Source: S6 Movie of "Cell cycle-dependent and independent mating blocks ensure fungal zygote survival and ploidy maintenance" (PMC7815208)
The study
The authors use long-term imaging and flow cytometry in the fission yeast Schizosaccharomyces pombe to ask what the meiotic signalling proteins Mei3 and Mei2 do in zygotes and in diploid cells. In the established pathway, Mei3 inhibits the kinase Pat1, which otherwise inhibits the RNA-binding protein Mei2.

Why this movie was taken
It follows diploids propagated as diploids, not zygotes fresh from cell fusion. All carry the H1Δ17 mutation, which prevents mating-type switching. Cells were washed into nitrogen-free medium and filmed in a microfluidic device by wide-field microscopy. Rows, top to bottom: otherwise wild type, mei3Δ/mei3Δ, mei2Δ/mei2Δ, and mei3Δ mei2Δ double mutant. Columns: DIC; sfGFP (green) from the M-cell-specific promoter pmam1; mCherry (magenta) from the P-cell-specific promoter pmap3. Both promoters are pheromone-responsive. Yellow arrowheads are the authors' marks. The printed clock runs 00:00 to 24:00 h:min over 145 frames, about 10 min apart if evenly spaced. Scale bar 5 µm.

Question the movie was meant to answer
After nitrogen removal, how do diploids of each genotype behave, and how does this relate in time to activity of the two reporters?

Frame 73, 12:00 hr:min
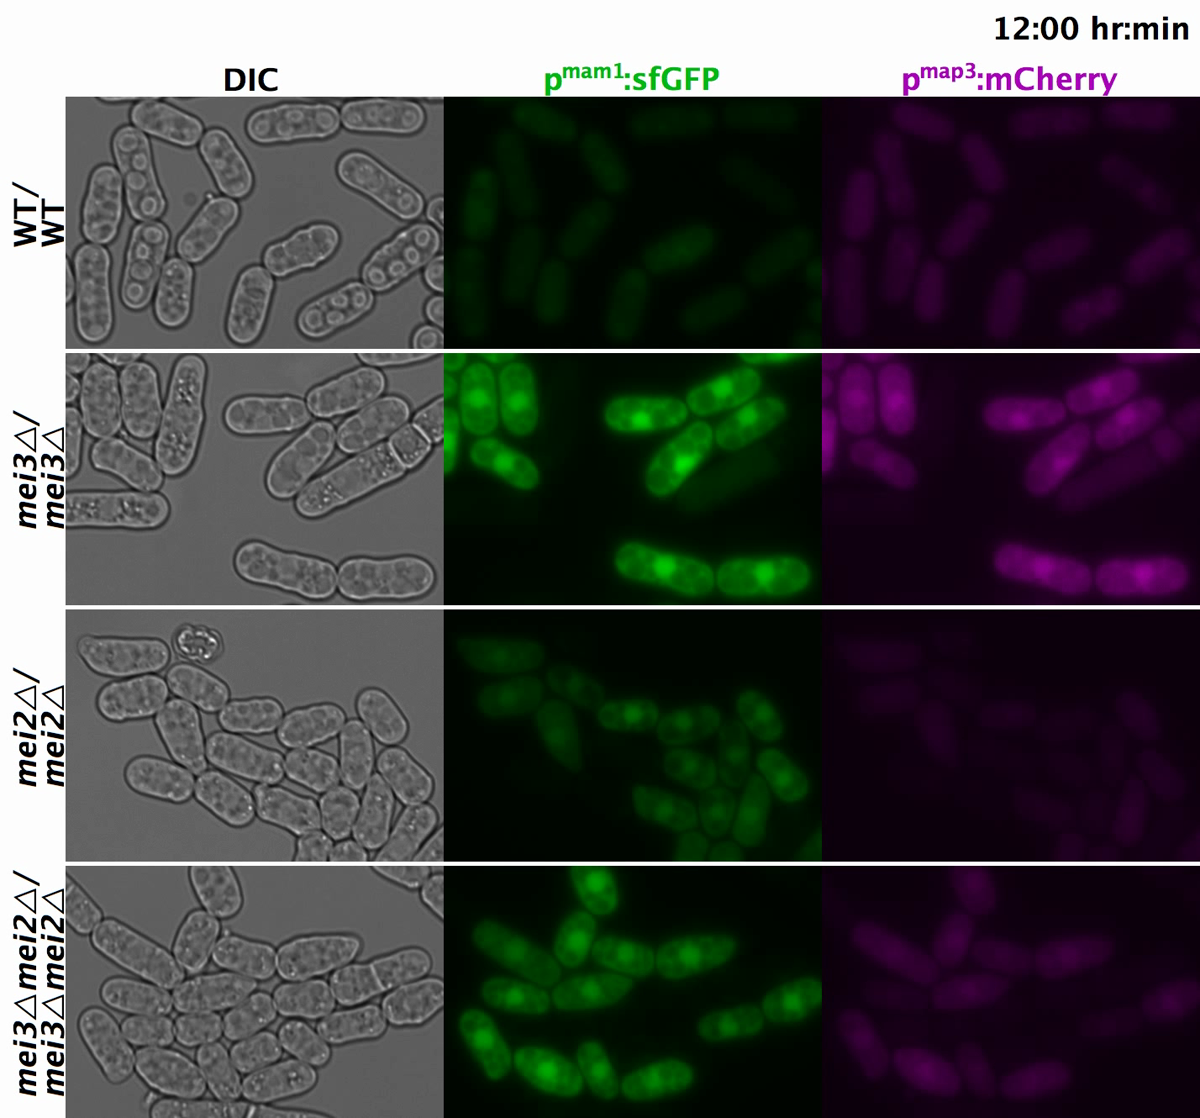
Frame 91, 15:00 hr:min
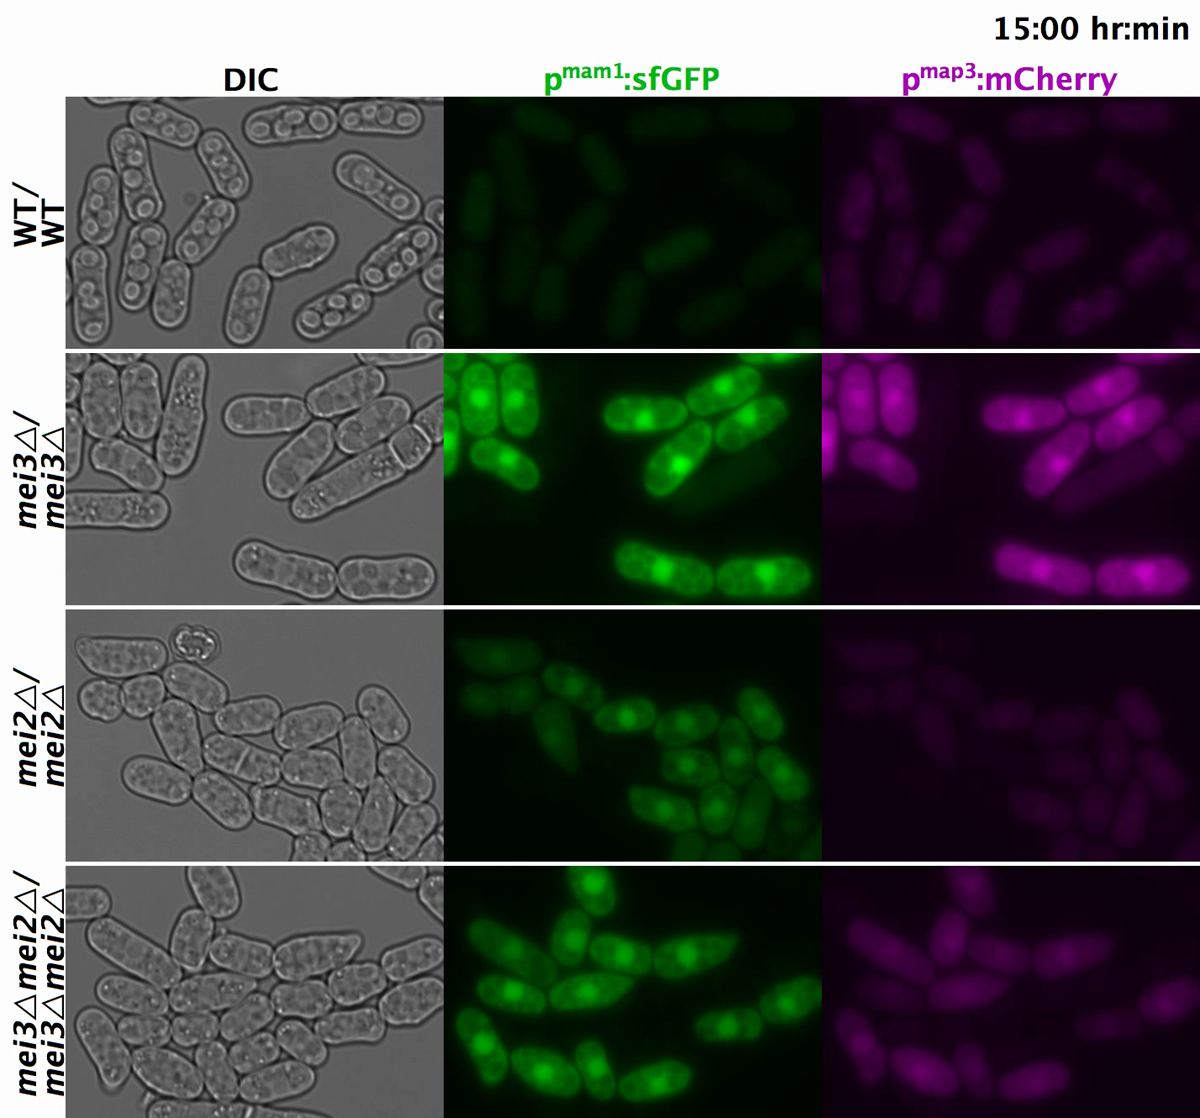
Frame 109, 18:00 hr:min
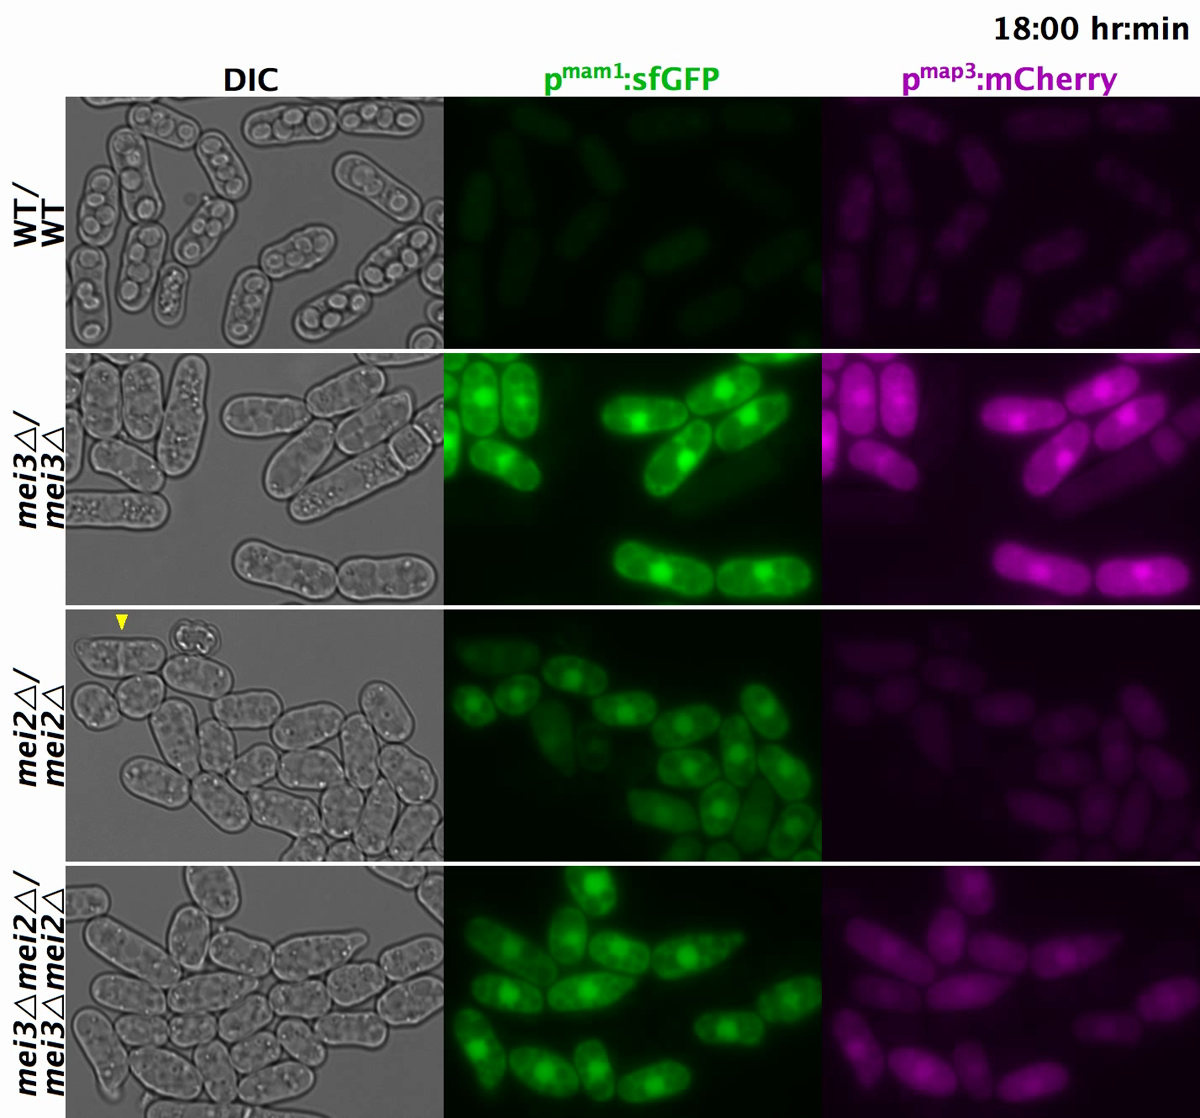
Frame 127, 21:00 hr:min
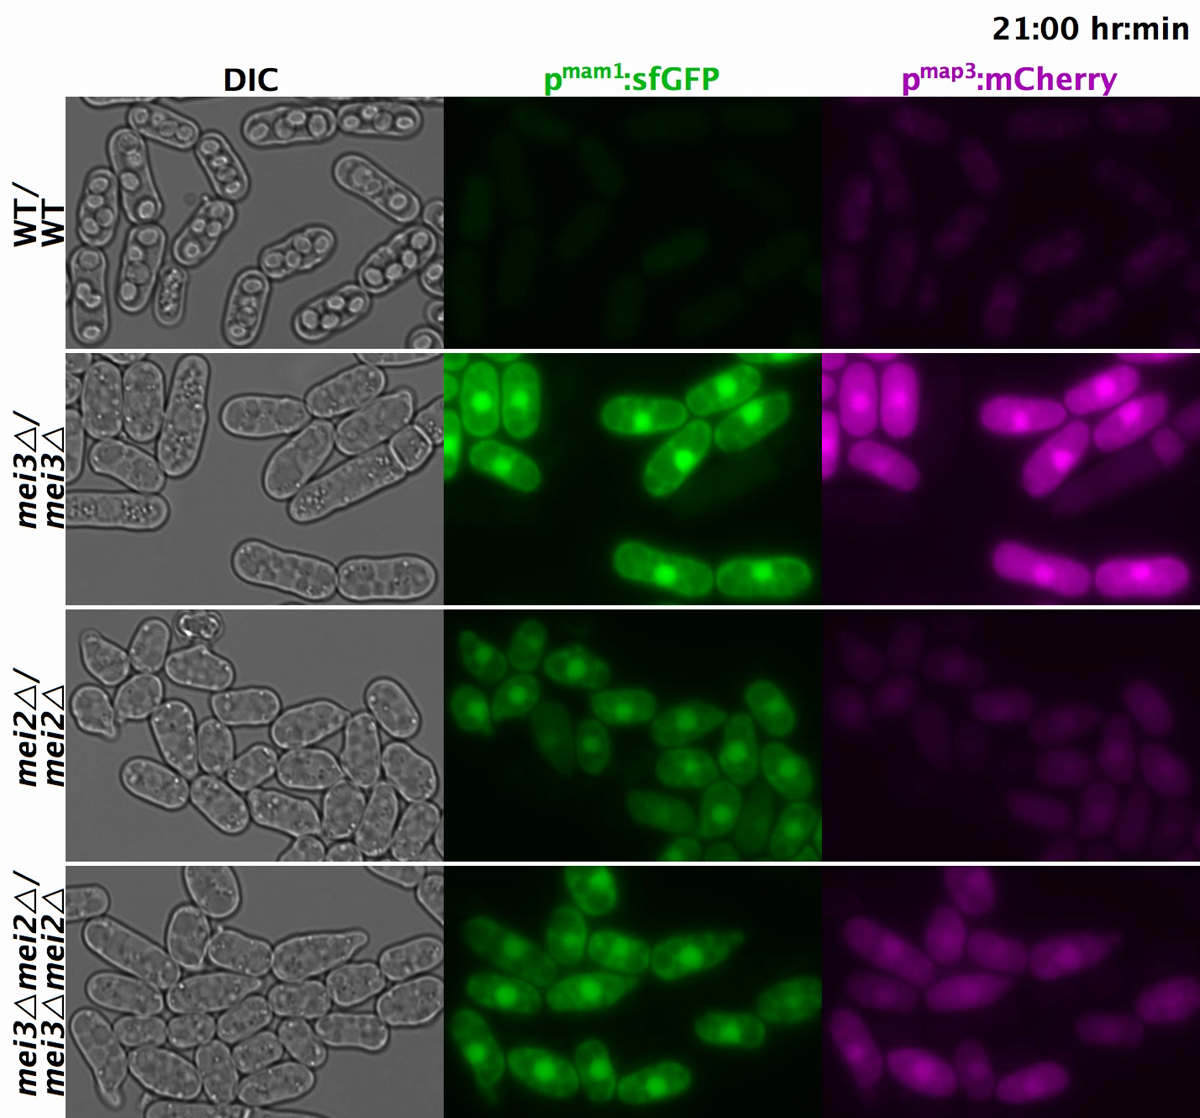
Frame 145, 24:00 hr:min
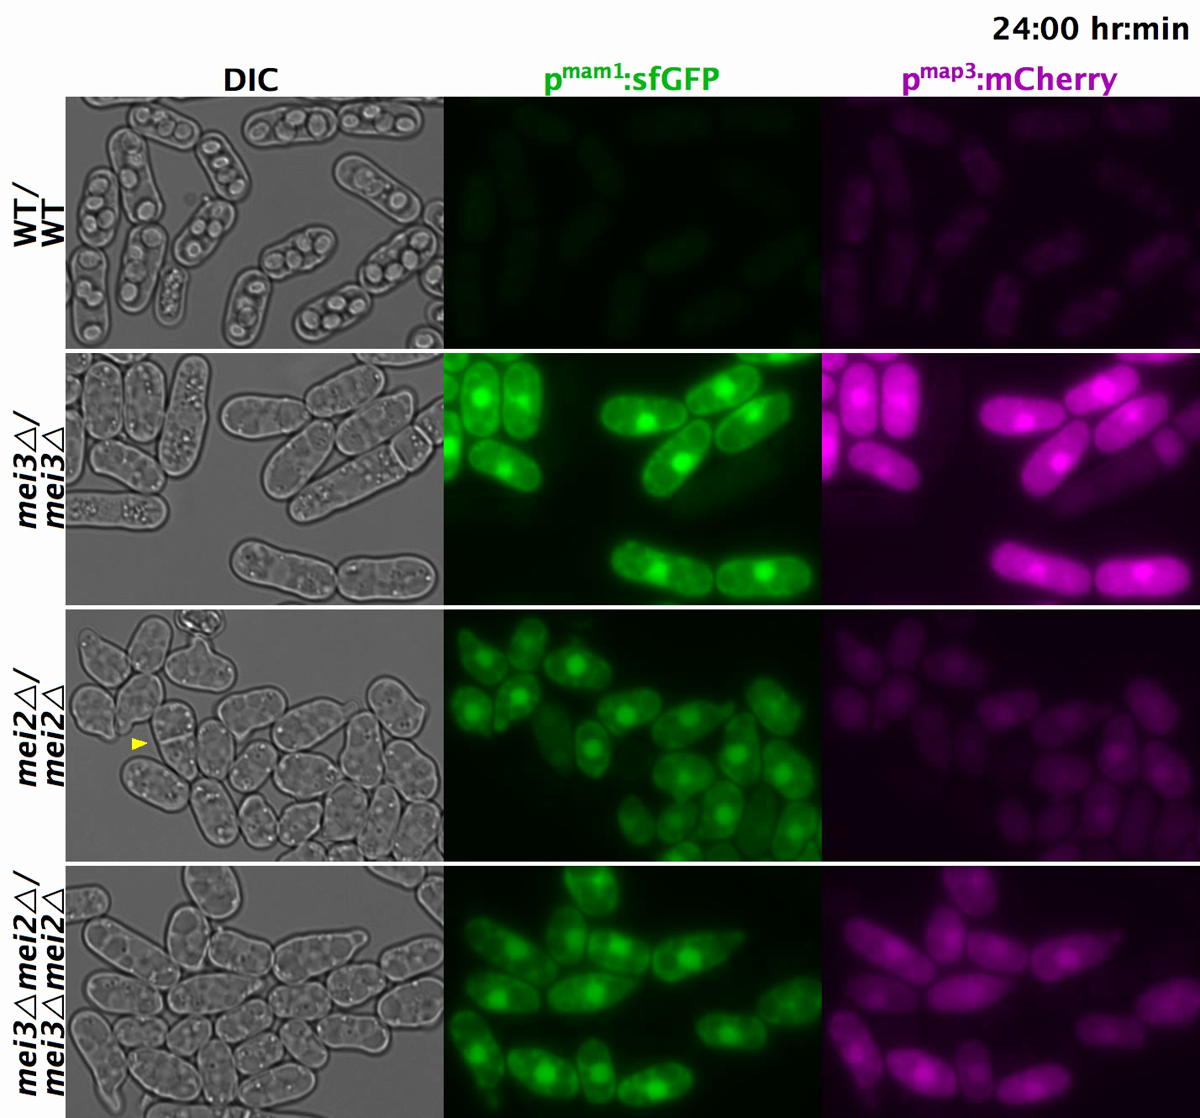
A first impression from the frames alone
A mei2Δ cell switches off the M-type programme, loses sfGFP and divides many hours later: shutdown without Mei2. Frames: this cell is among the brighter responders with a nuclear sfGFP peak until about 11:00. From roughly 12:00-14:00 its signal becomes diffuse and dim while neighbours brighten, and it divides at about 22:00-23:00. Established: CDK activity inhibits Ste11, so mating transcription should fall when a cell leaves G1. Inference: wild-type shutdown of pmam1 is easily read as a result of Mei2-driven meiosis, but something similar occurs here without Mei2, whereas healthy mei3Δ cells keep sfGFP high. Shutdown may therefore follow Mei3-linked exit from G1, with loss of sfGFP marking S-phase entry many hours before the septum. It rests on few cells, and crowding makes tracking imperfect.

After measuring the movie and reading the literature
Pheromone reporters stall before starved yeast divide
In one field of starved diploid yeast lacking Mei2, all four reporter-expressing cells seen to divide had stopped gaining the green mating reporter about 2 to 16 hours beforehand, and all four daughters of the two earliest dividers then brightened again; the cause was not tested.

Starved mei2Δ diploids cannot undergo meiosis, yet some divide. Whether their reporter stall marks S phase, as proposed, could not be tested: no replication marker or short-lived reporter exists for these diploids in the movies opened.

As first written, the sequence combines two cells. The arrowed cell C was a late responder, still brightening at 12-15 h; its GFP fell only from about 16 h, by about 20%, before a septum at about 22:00. Neighbour D turned diffuse at 12-14 h, and no septum was seen in it.

The corrected pattern: in this one field, 4 of 4 expressing mei2Δ cells seen to septate had stopped gaining GFP first. In the five hours before the septum, 3 of 4 were flat or falling (A +0.03, C -1.6, T -0.8 units/h) against +0.8 to +8.3 in seven unseptated risers; B still averaged +2.4 and flattened only about 2 h before. mCherry was also slower (about 0.6 in A, C, T against 2.1-4.3). Cells were sorted with the outcome known.

Several measurements go the other way. In C, mCherry rose by half after GFP had peaked, so the reporters did not stall together. Riser H was nearly flat in GFP without dividing. D stalled without a seen septum. Double-mutant cells can flatten or lose sfGFP, and one dim mei3Δ cell did too. Nuclear contrast overlaps between stalled and bright cells of other genotypes. What separates the genotypes better is late mCherry, which kept rising in 10 of 10 double-mutant and 9 of 9 bright mei3Δ discs.

Wild type loses 64-76% of peak sfGFP in 14 of 16 tracks, far more than the 12-20% in mei2Δ cells C, D and T. A stall can occur without Mei2; the deep loss was not seen without it.

After division, 4 of 4 daughters, from two mothers, brightened again in both reporters, and at least one formed a projection.

Leaving G1 is the best inference. Fig 4 agrees at population level: replicating genotypes are dim and diffuse, 2C-arrested ones bright and nuclear. But the dividing cell in Fig 4C shows no clear GFP fall, and most expressing mei2Δ cells here still rise although flow is mostly 4C.

The source already reports the division and proposes Mei3-CDK repression of Ste11; the G1 limit on Ste11 is established (PMC5760542). What remains new is the timed stall and the daughters' renewed rise, in few cells.

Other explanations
(a) Early bright cell confused with the cell that divides: true of the account as written (C and D merged); the corrected stall is seen in C, A and T separately.
(b) General late sfGFP flattening: real in the double mutant (92->72, 118->102; another flat at 53-61 from 12 to 24 h), so GFP alone is not a marker. mCherry still rises there in 10 of 10 discs, which C, D, A and T do not match late on. As the full explanation about 0.15.
(c) Stall tied to a later step (G2, mitotic preparation) or to low metabolism: not excluded; B stalls only about 2 h before its septum and the last contrast drop in C coincides with septation. About 0.35 for timing.
(d) Early inducers have a low ceiling: fits A, B, T; C reached 75 before falling and B daughters exceeded 100. About 0.15.
(e) Sick cells: four septate and two give rising daughters; D could be this. About 0.05.
(f) Photobleaching: neighbours rise under the same light and T is nearly flat for over 10 h. About 0.05.

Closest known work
PMC7815208 (source, opened by passages and figures): nearest. Same movie, same proposed logic (Mei3, G1 exit, CDK, less Ste11). It scores septa, DNA content and shmoos. Left as new: the per-cell reporter stall before the septum (4 of 4) and renewed rise in daughters (4 of 4 from 2 mothers).
PMC5760542 (opened by passages): model; cites Cdk1 phosphorylation of Ste11 blocking DNA binding, pheromone-dependent transcription in G1. Same mechanism; no mei2Δ diploid single-cell data.
PMC1693924 (abstract opening only): microarrays of pheromone-targeted genes.
The primary CDK-Ste11 papers (refs 15-16 of the source) were not found by search.

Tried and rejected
Peak over a low percentile gave spurious early ratios. The revised contrast (98th/25th percentile) also fails as a discriminator because genotypes overlap. Automated segmentation gave no usable trace for C, so mei2Δ cells used hand-set centres. Two double-mutant discs (187,198; 248,196) missed their cells. sfGFP fading alone rejected as a marker. S2 mCherry viewed, not quantified, because fusion mixes cytoplasm; S8 has the same confound; S10 has no mating reporter.

